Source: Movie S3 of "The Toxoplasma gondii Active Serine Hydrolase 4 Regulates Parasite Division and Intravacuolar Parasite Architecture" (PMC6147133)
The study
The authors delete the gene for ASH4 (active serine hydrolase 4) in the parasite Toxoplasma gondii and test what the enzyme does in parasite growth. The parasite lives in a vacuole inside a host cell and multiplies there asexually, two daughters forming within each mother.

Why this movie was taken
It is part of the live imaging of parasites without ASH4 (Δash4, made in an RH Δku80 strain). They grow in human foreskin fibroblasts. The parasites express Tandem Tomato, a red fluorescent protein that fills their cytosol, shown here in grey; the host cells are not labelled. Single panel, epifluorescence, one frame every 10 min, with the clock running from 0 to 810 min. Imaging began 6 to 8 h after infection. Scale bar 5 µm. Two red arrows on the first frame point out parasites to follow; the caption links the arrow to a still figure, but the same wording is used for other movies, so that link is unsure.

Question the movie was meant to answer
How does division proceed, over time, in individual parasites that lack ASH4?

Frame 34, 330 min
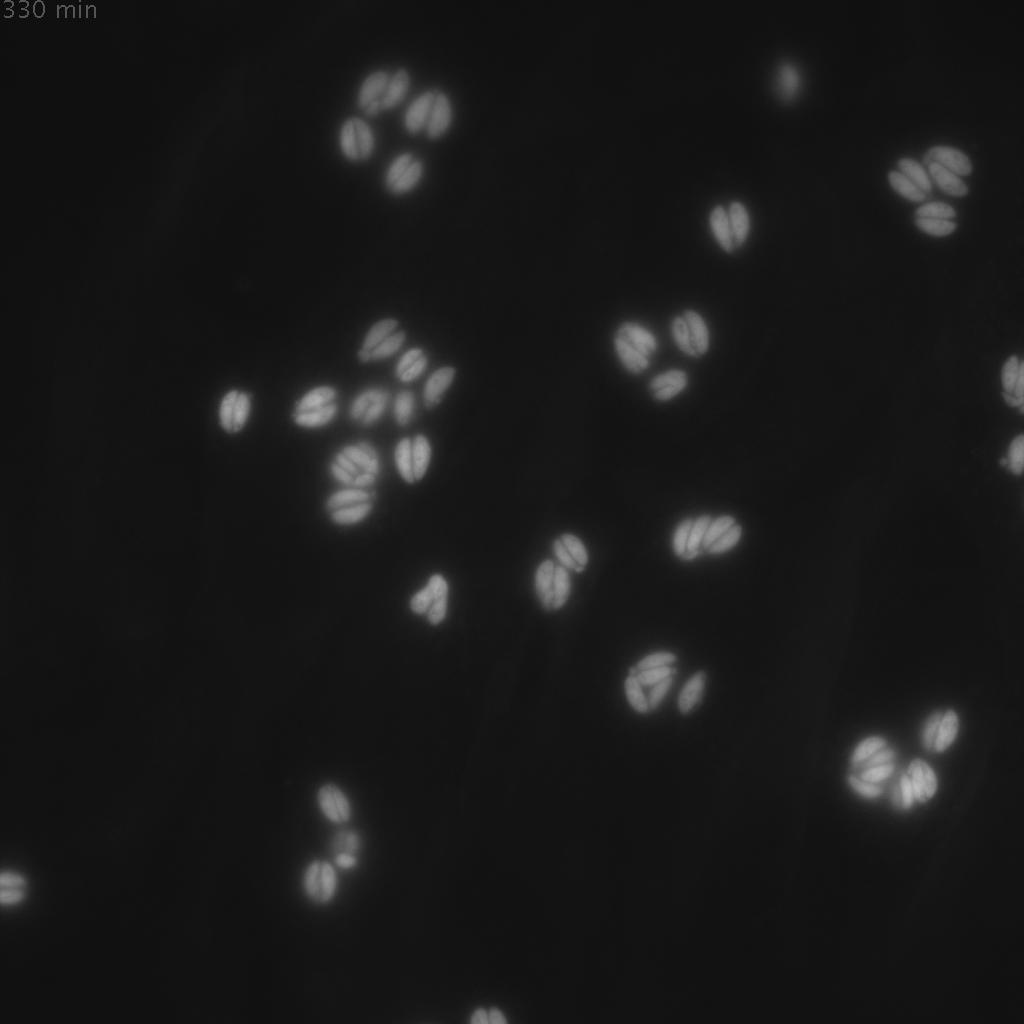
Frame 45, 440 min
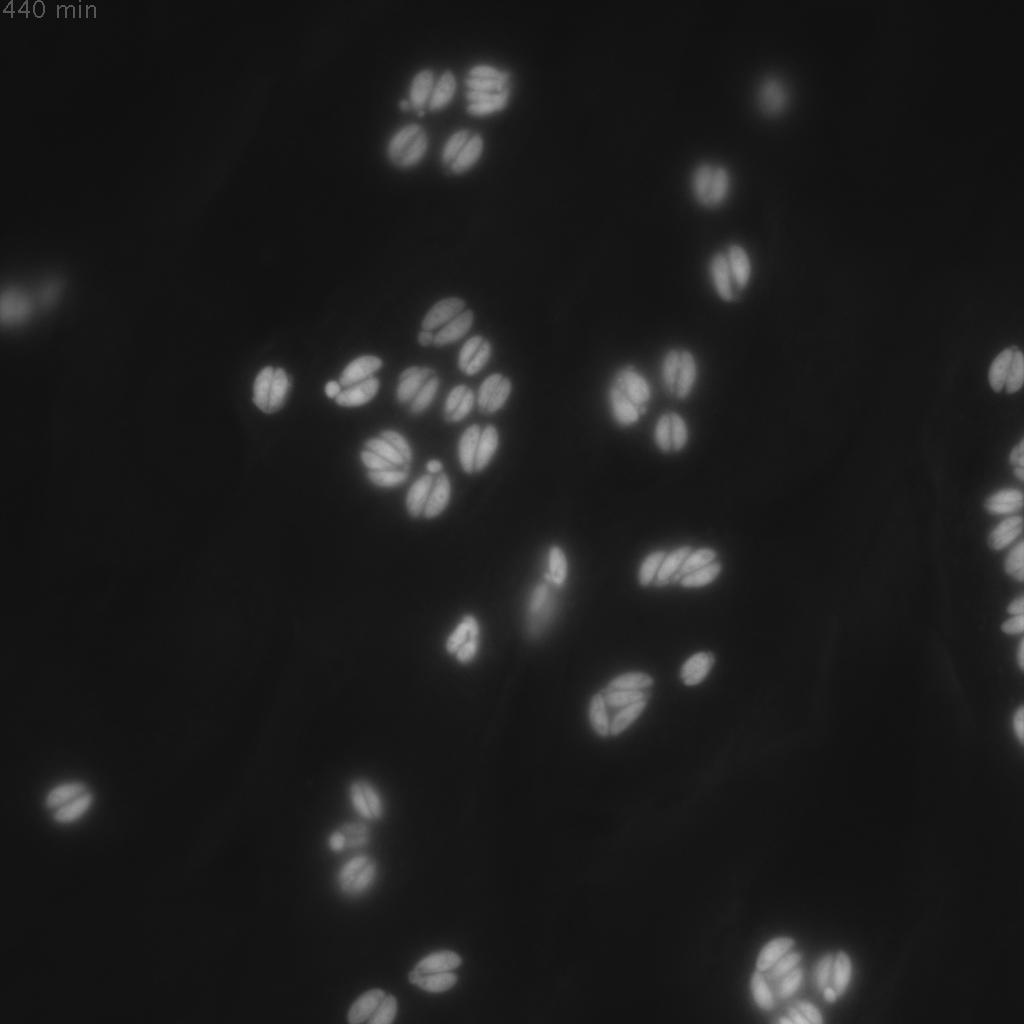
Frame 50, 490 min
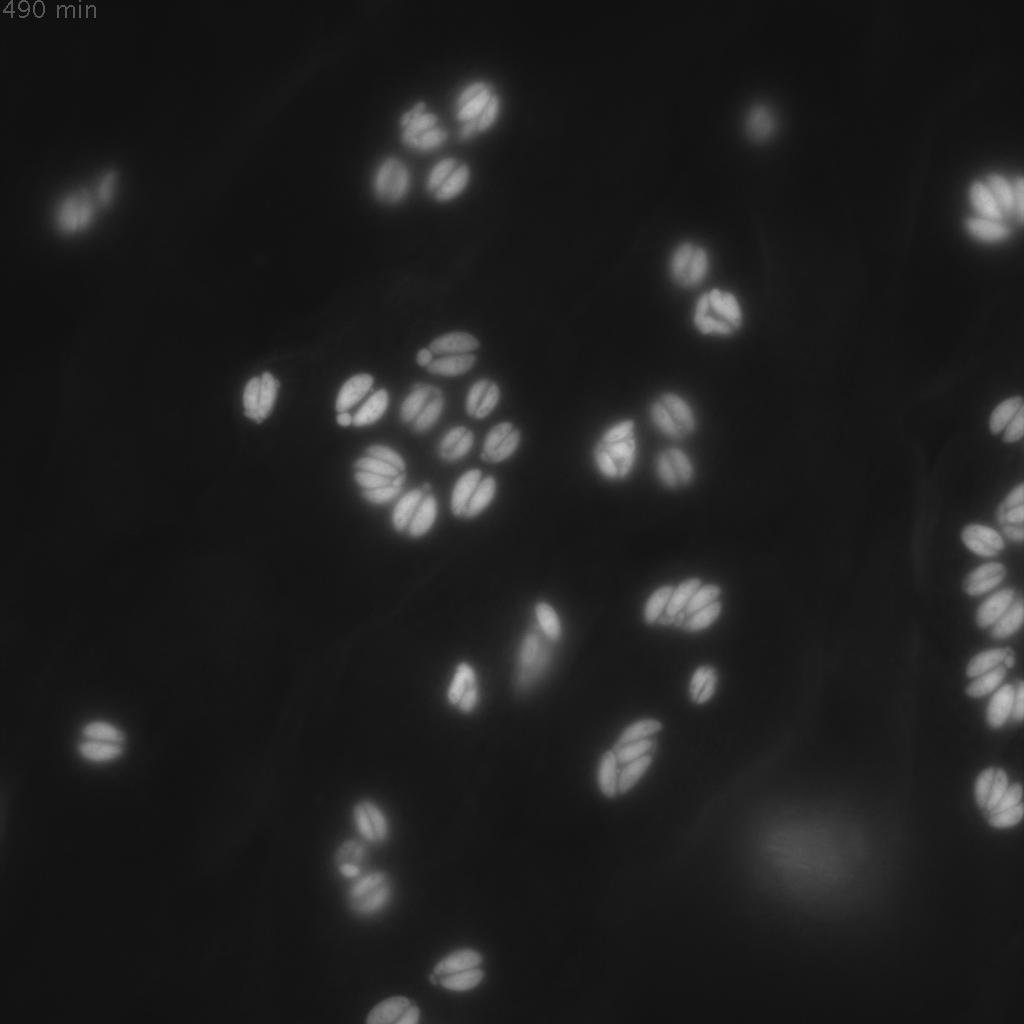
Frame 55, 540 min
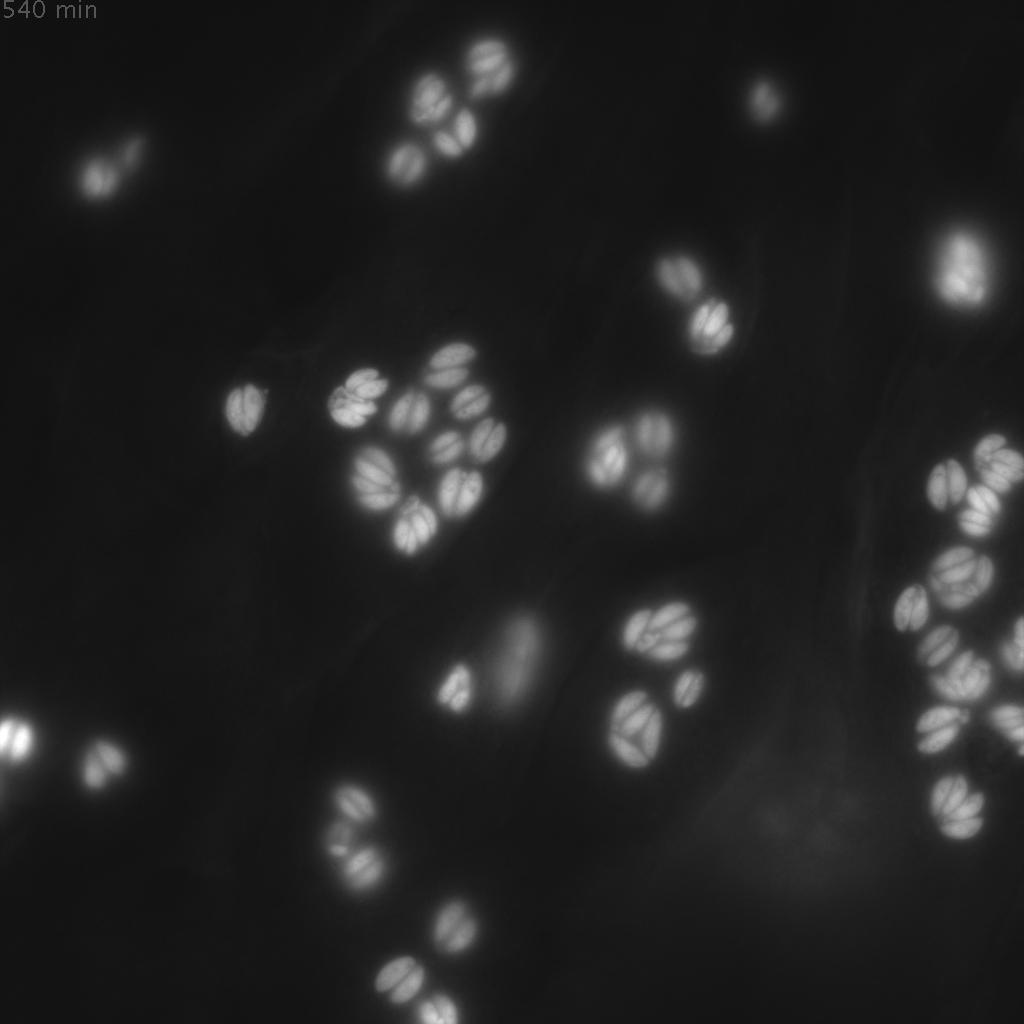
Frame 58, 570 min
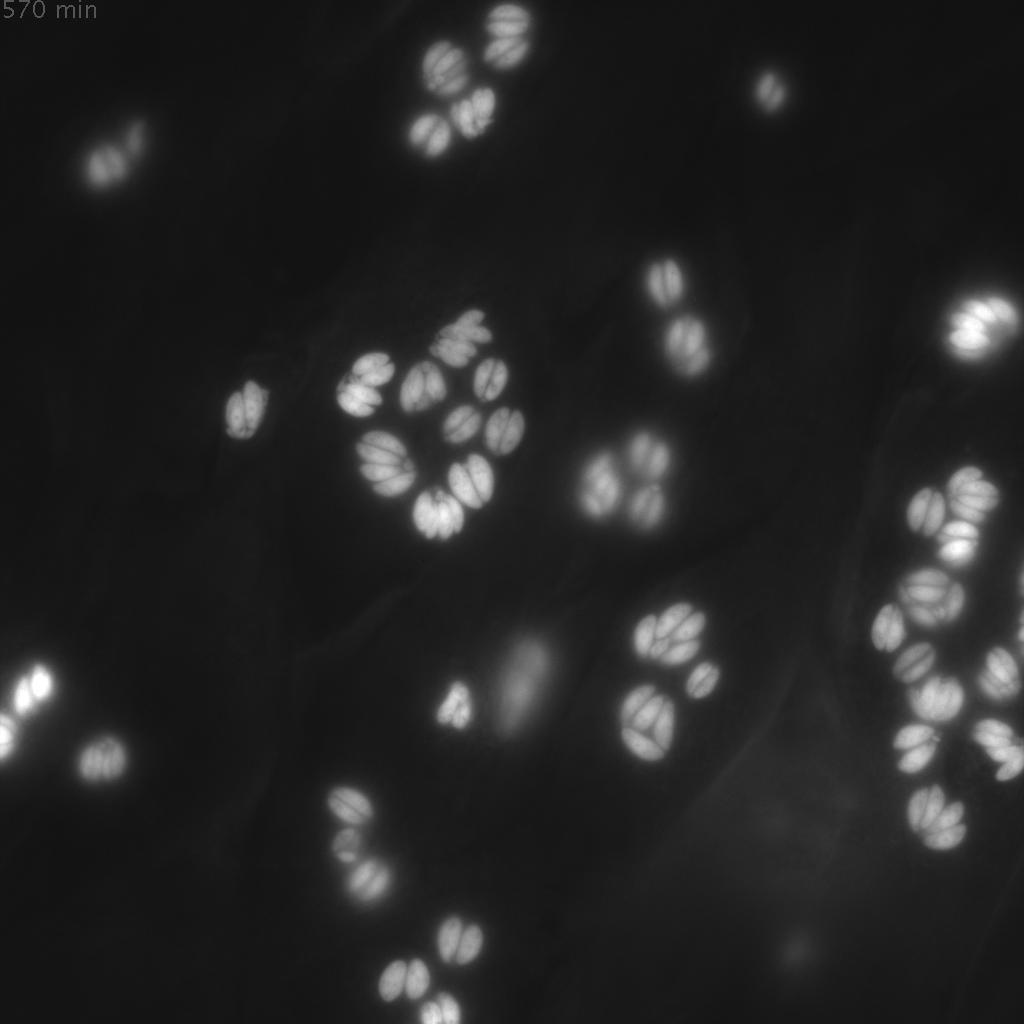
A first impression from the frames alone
Cytosol-filled beads swell on several separate pairs within about an hour, mid-cycle, then disappear. Seen: pairs without obvious beads at 330 min carry bright round beads by about 400 min, mostly at one end of the seam. One bead shrinks almost away by 490 min. The left-edge pair loses its bead around the time it becomes four, at 520-540 min. Inference: because the pairs already existed, the beads are not simply left behind at the last emergence. They could be residual bodies inflating between divisions, or cytoplasm displaced by early budding. Near-coincident appearance in separate vacuoles hints at a host-level or osmotic influence, but similar cell-cycle phase could explain it.

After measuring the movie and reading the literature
Rear-end cytoplasm beads swell, then shrink before division
In Toxoplasma lacking ASH4, a round bead of cytoplasm at the rear end of some parasite pairs swelled over about 1.5 to 3 hours and then shrank during the hour before daughters emerged (3 of 3 measured pairs; 6 of 8 beads seen in all); whether its contents flow back is not proven.

What could not be tested comes first: one cytosolic colour cannot show membrane continuity or return flow, and wild type was filmed at coarser scale.

Toxoplasma daughters stay joined at their rear ends through a residual body. The first reader saw round, cytosol-bright beads appear on established pairs and vanish. They are real. In three tracked pairs, beads grew to 2.4-2.7 µm over about 1.5 to 3 h, then shrank over several frames. No pixel was saturated in frames 26-52, the parasites stayed sharp, and each bead turned with its own pair.

The loss is tied to the next division. A peaks at frame 48 and divides at 53; B 47 and 53; C 49-52 and 57. Counting every bead seen, 6 of 8 were shrunken or gone before emergence (A, B, C, D, F and one in Movie S2). The two exceptions are both in lone vacuole G, where one bead lasted through emergence and another until it. A's bead was small but still present one frame before. Pairs E and H divided with no discrete bead, so a bead is not required. Pair C was born around frames 14-16 but shows its bead only from about 33, so it is not simply a leftover.

Do the contents return? Whole-vacuole signal never dips while beads drain. In A and B the parasites themselves brighten faster than before (A from +6% to +26% per four frames; B from +8% per four frames to +23% in three). Against this, C does not discriminate, the total gains of B and C lie within the range of bead-free vacuoles, and the reference pair is at another cycle phase. Return is therefore the favoured inference, not a result.

A host-level trigger is unlikely: onsets are spread and a same-cluster neighbour has no bead. Similar cycle phase is enough. Displacement of cytoplasm by budding remains open.

In Movie S2, 1 of 5 tracked vacuoles repeats it. In wild-type Movie S1, 0 of 6 shows a large bead, though the arrowed vacuole clears small basal material before dividing. A mutant-specific effect is not established.

The source paper names these structures residual bodies, and Fig. 4A's arrows come and go around divisions, without comment on timing in the passages read. Its FRAP supports sharing within pairs. The nearest work has maternal IMC recycled from the residual body after emergence. What remains new is the size course of a cytosol-filled bead before emergence, in Δash4 only. Bleaching a shrinking bead, with a membrane marker, would decide it.

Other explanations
1. Budding displaces maternal cytoplasm into the bead, later taken back: about 0.4 as the driving force. Compatible with the main explanation, not tested. Weak against: E and H divide with no discrete bead.
2. Host-level or osmotic trigger: about 0.05. Onsets in A-C are spread over at least 6 frames, pair E in the same cluster forms no bead, and each bead peaks 5-8 frames before its own pair's emergence. Similar cycle phase explains the near coincidence.
3. Detached material or an aborted daughter that is lost or degraded: about 0.1. Against: smooth shrinkage with no drop in totals. Slow loss masked by growth is not excluded, above all in C.
4. Focus or rotation hiding the bead: about 0.03 for A-C, higher for D, F and G first round (bead not seen in f20).
5. Blebbing from light stress: about 0.1. The parasites go on to divide, but no unexposed control exists.

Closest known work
All opened, read as passages around search words.
Nearest: PMC4134349. Maternal IMC (GAP40) leaves the residual body and is recycled into daughters AFTER emergence, during about 2 h of maturation. Same: residual-body material is recovered. Left as new: size changes of a cytosol-filled bead BEFORE the next emergence, in Δash4.
PMC6147133 (source): same objects named as residual bodies and arrowed in Fig. 4A; no fill-and-shrink course described.
PMC5375643: the F-actin network collapses and retreats to the residual body during replication, then re-forms. Cycle-linked, but no cytosol or volume measure.
PMC6744512: residual body stores and sorts recycled micronemes.
PMC5477499: shared cytosol by FRAP; residual body size varies with fitness and organelle placement; no time course over the cycle in what was read.
PMC6372287, PMC6785269: actin regulators and the residual body; nothing on this timing in the passages read.

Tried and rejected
Host-level or osmotic synchrony: rejected on spread onsets and a bead-free neighbour. Focus, saturation and drift as the cause: rejected for A-C only. 'Every pair has a bead': rejected (E, H). 'Beads are always gone before emergence': rejected by G, twice. 'Bead-carrying pairs gain more total signal than bead-free ones': not upheld; C gains less than E and B is close to J. C as mass-balance evidence: dropped, since +19% rested on counting the unseparated bead as zero at f55. My earlier '30-50 min before emergence' is corrected to 50-60 min. Wild-type frequency comparison: not possible at the coarser scale. Pair I: tracking and focus too poor. One track sheet was incomplete.

